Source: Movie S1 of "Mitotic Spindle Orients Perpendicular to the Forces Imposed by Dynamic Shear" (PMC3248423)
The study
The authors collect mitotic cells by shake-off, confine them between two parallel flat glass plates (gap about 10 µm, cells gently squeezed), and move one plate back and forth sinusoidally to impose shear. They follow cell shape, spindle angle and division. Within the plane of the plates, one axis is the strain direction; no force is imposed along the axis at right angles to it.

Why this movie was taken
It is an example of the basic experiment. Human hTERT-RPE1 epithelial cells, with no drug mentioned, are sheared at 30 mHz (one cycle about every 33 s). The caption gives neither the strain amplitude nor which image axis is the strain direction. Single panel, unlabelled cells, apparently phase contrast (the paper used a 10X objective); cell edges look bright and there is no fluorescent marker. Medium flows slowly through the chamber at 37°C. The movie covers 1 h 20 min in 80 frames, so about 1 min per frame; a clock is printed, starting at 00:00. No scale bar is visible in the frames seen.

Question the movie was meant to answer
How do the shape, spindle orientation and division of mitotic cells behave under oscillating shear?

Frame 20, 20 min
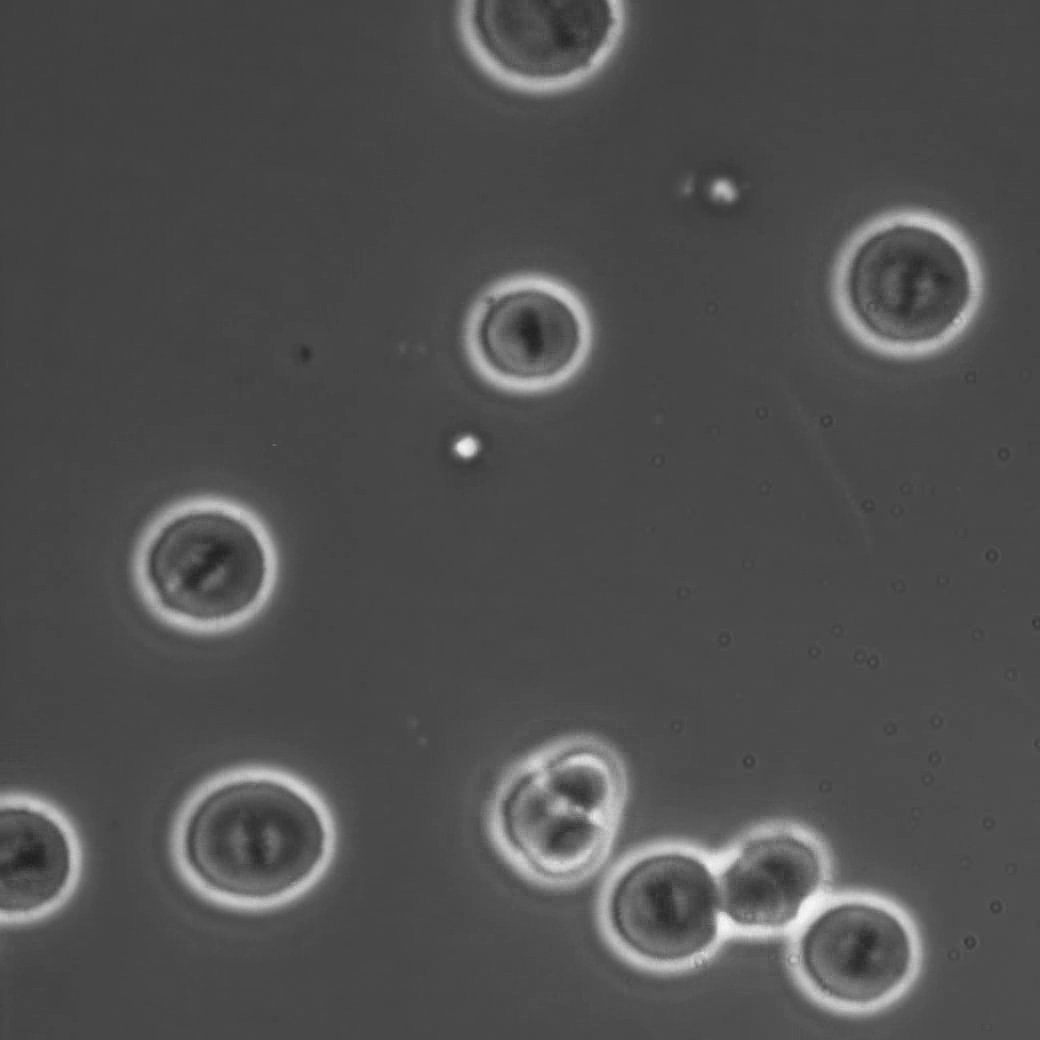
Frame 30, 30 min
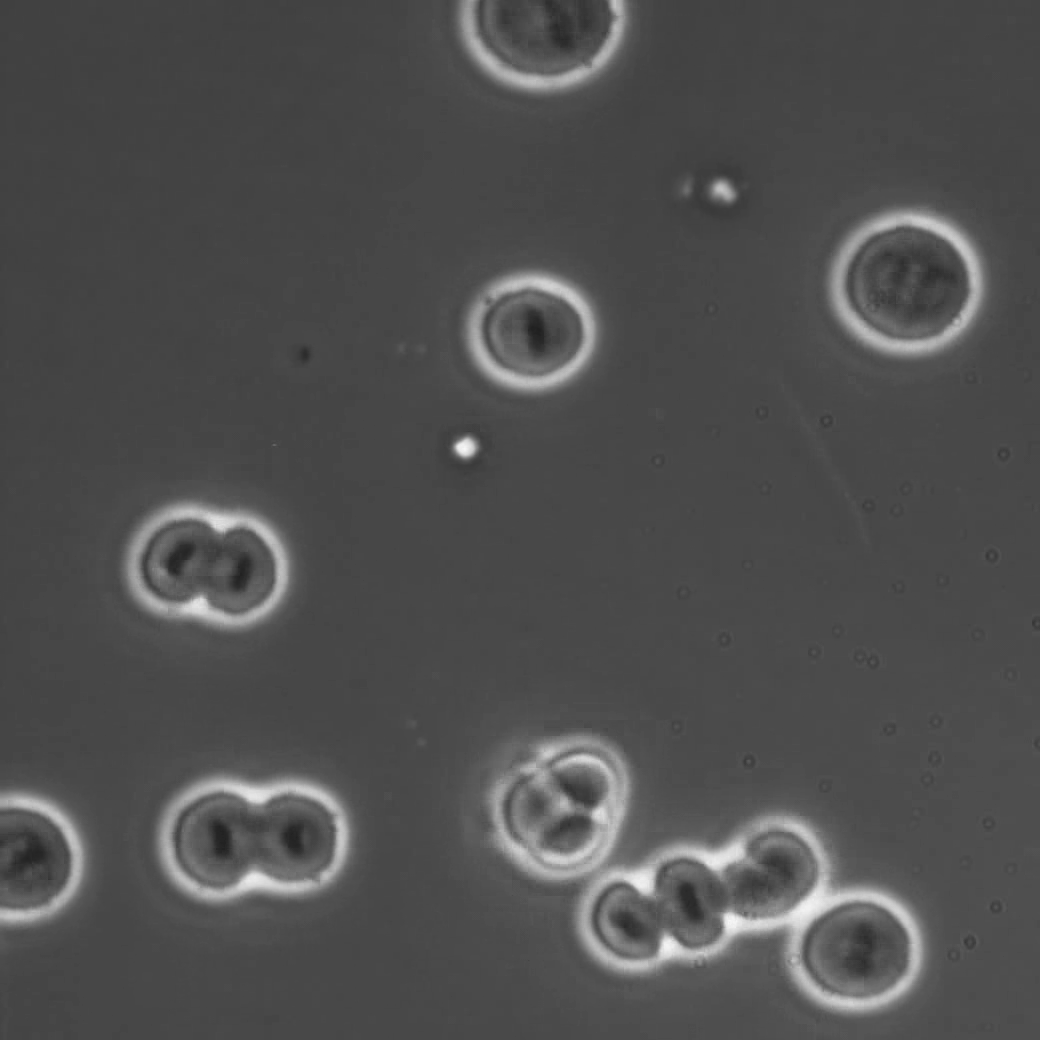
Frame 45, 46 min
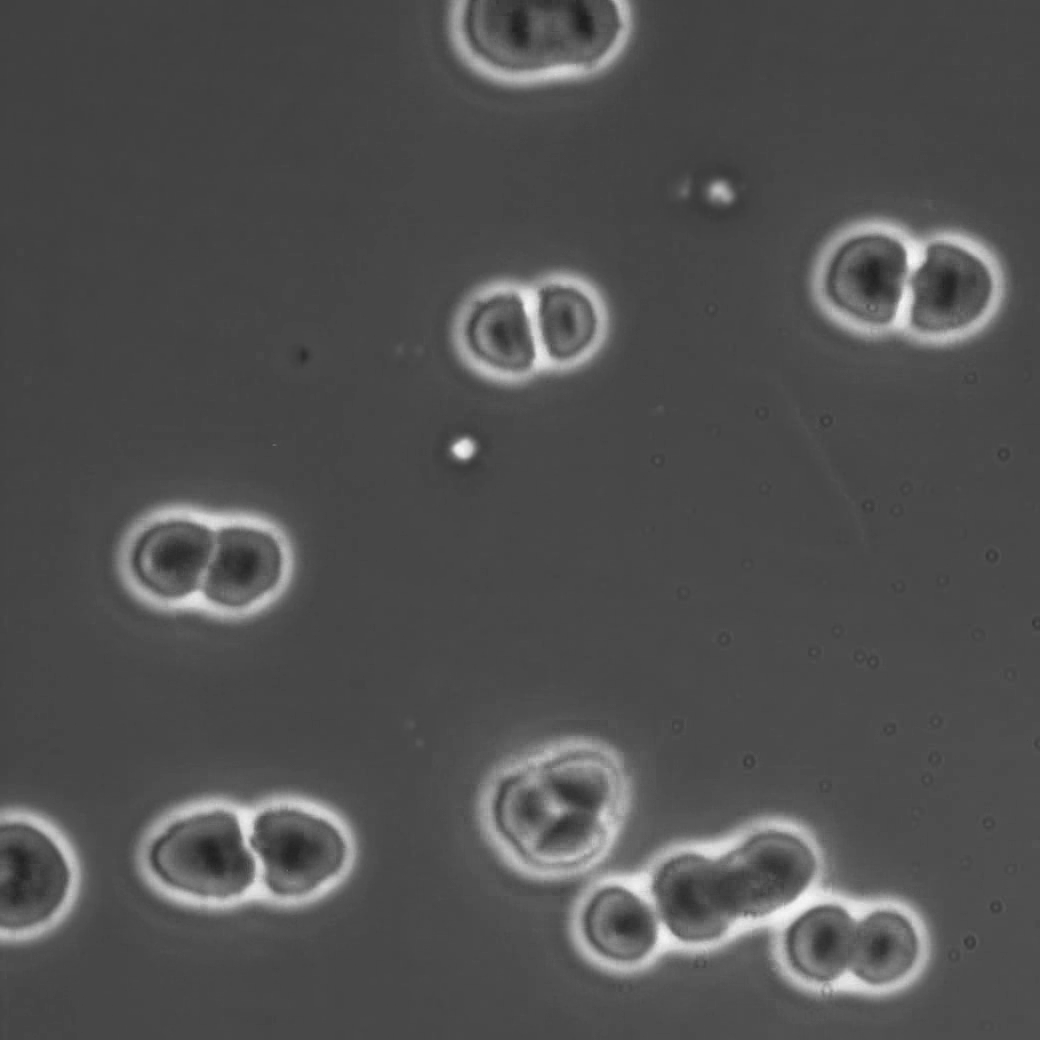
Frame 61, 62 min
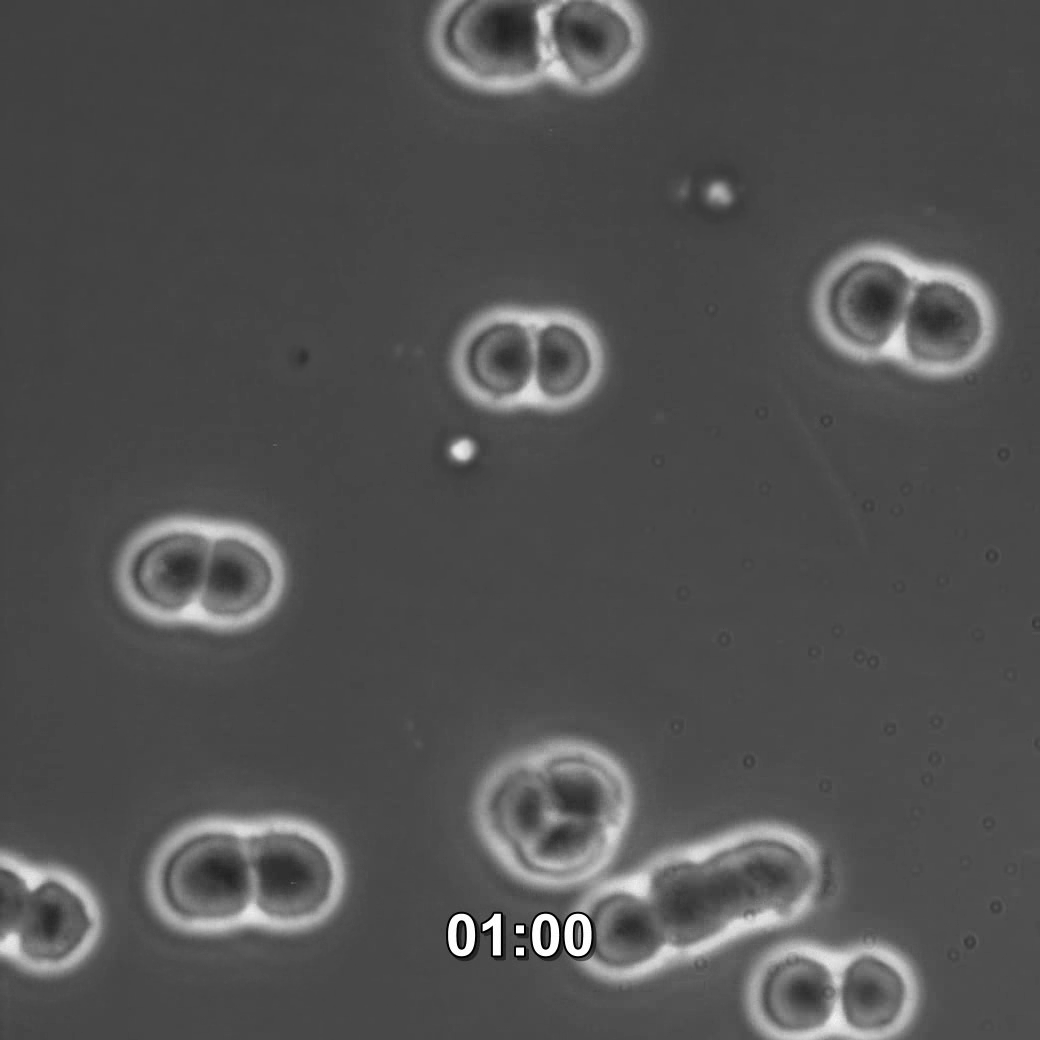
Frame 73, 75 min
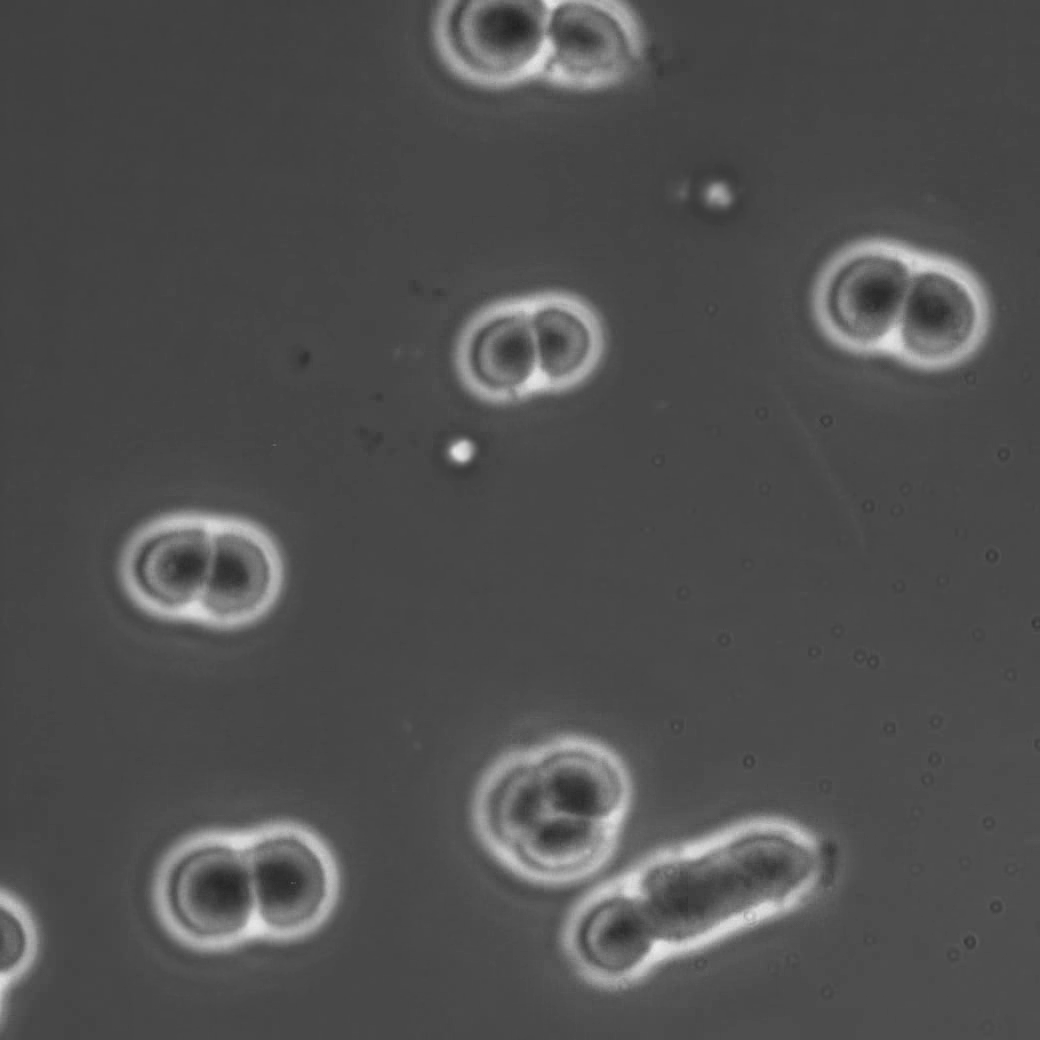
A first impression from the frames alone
Every gripping cell stretches at only one extreme of the shear. Frames: the small touching cells elongate near 8 and 16 min. The compact cluster elongates near 16, 34, 48, 54 and 73 min. The lower-left daughter's corner appears at 67, 73 and 79 min. All these times fall near the upward peaks of the kymograph, and near the opposite extreme (about 25, 31, 50, 57 and 63 min) the cluster is rounder. The cluster and small-cell stretch is also oblique, although the cells are displaced almost straight along the strain axis. Inference: a cell held equally by both plates about a neutral position should strain at both extremes. One-sided strain suggests bonds that form or renew near one extreme, a non-zero mean strain, or catch-and-release adhesion that rectifies the oscillation. A gap that narrows at one phase is less likely, because the upper-right round cell keeps nearly constant edge spacing.

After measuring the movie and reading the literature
One-sided stretching is mostly two-sided under shear
A clump of cells gripping two sliding glass plates looks stretched only at one end of the plate's stroke, but it also grows taller at the other end; only one of the cells we could measure stayed clearly one-sided.

What could not be tested comes first: plate position, adhesion sites and second-by-second shape are missing, so the cause below is inference.

Cells that begin to spread between two sliding plates hold on and are pulled. The reader saw such cells lengthen only at the upward end of the stroke. The lengthening is real. Of four named objects, one is two-sided, one mixed, one truly one-sided and one cannot be judged.

The plates' motion appears as a vertical oscillation of about ±20 px, slowed by sampling to 6.18 frames. Four round mitotic cells serve as controls. Their area changes with phase by about half a per cent, so the gap is not closing at one end, although all four are 1-2 px taller at the upper extreme, unexplained.

The compact cluster does look longest at the upper extreme, with aspect ratio 1.33 against 1.17 and 1.10. But its height along the strain axis is 178, 161 and 175 px, a gain of about 10% at both ends. The 60° width peaks at the upper extreme and the 120° width at the lower. Its diagonal component follows displacement almost linearly. A resting oblique shape is thus reinforced by one stroke and cancelled by the other. The caveats are that the diagonal barely changes sign, and only in later frames, and that outline area also grows at both ends, so veil or halo may contribute.

The left side of the cluster lags the right in 17 of 17 comparisons, as in the pair (17 of 17), but only 4 of 17 times in a round control. I infer sideways-offset attachments to the two plates, which turn a straight stroke into an in-plane shear.

The small pair is mixed: taller at both extremes in its central column early on, but not in every column or in total height.

In Movie S2 one cluster was measured. Its nuclei swing from +0.37 to −0.18 in diagonal anisotropy, and their vertical spread rises at both extremes, more at the lower. A general preference for one extreme therefore fails in the one movie available.

The corner on one lower-left daughter remains one-sided in three of three late cycles. A rim patch pulled by one plate would suffice; a bond strengthened on the out-stroke is not excluded. The cluster's near-zero lag does not favour cyclic bond release.

The source paper draws the two-plate shear (Fig 1A) but measures only slow elongation of mitotic cells. What is left as new is a minor mechanical detail in two clusters.

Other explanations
1. Catch-and-release or phase-specific bonds (about 7%). For: 1 daughter with a truly one-sided corner. Against: cluster diagonal shape is within about 5° of exact antiphase with displacement (early half about 9°, late about 4°), so no clear loading/unloading difference. Not excluded: events faster than 1 min; phases are pooled over different cycles.
2. Non-zero mean strain or shared stroke offset (about 50% as a contributor). For: resting diagonal 0.025-0.063; 4 of 4 round cells slightly taller at the upper extreme. Against: the S2 cluster leans to the lower extreme. This is the one part of the reader's list that survives; plate position would decide it.
3. Gap varying with plate position (<5%). Against: round-cell area 1st harmonic only about 0.3-0.5%. The 1-2 px round-cell height bias is not explained by this test.
4. Sampling artefact (<3%): upper, middle and lower phases each sampled many times (17/31/17 frames for the cluster).
5. Halo or veil changing with phase, enlarging the outline (about 20% contribution). For: area rises at both extremes. Against: the S2 test used dark nuclei, whose overall size stayed 42.8/42.9/42.2 while vertical spread rose at both extremes.
6. Pushing by neighbours (about 20% for the pair).

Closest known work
Nearest opened: PMC3248423 (source). Same cells, plates and movie; Fig 1A gives the shear geometry. Differs: no within-cycle shape, no attached post-mitotic cells. Left as new: only the small measurement that an attached cluster grows taller at both stroke ends (2 clusters in 2 movies).
PMC4169662 (opened, shear passages only): review citing the source; no phase-resolved shape.
PMC3495948 and PMC5081513 (not opened; openings seen): models of catch bonds under cyclic stretch and of bonds strengthened by cyclic force; neither concerns cells between two plates as far as the openings show.
Searches 29, 30, 34, 35, 36 and 39 gave nothing closer; the search sees only open papers, and the Cell Monolayer Rheology paper cited by the source was not found.

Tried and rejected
First seeds were misplaced by the sheet's label offset; redone in a check. Loose threshold failed. A check cluster harmonics include frames 65, 66 and 77 merged with the chain; replaced by area-filtered values. Inside-out pair edges failed; replaced by outside-in, which is mixed. S2 outline widths show the upper extreme narrowest and the lower widest (90° width 220/250/270), but the outline is cut by exclusion zones, so it is reported and not used; S2 column edges hit the search limit. Late pair dark-body moments were too noisy.

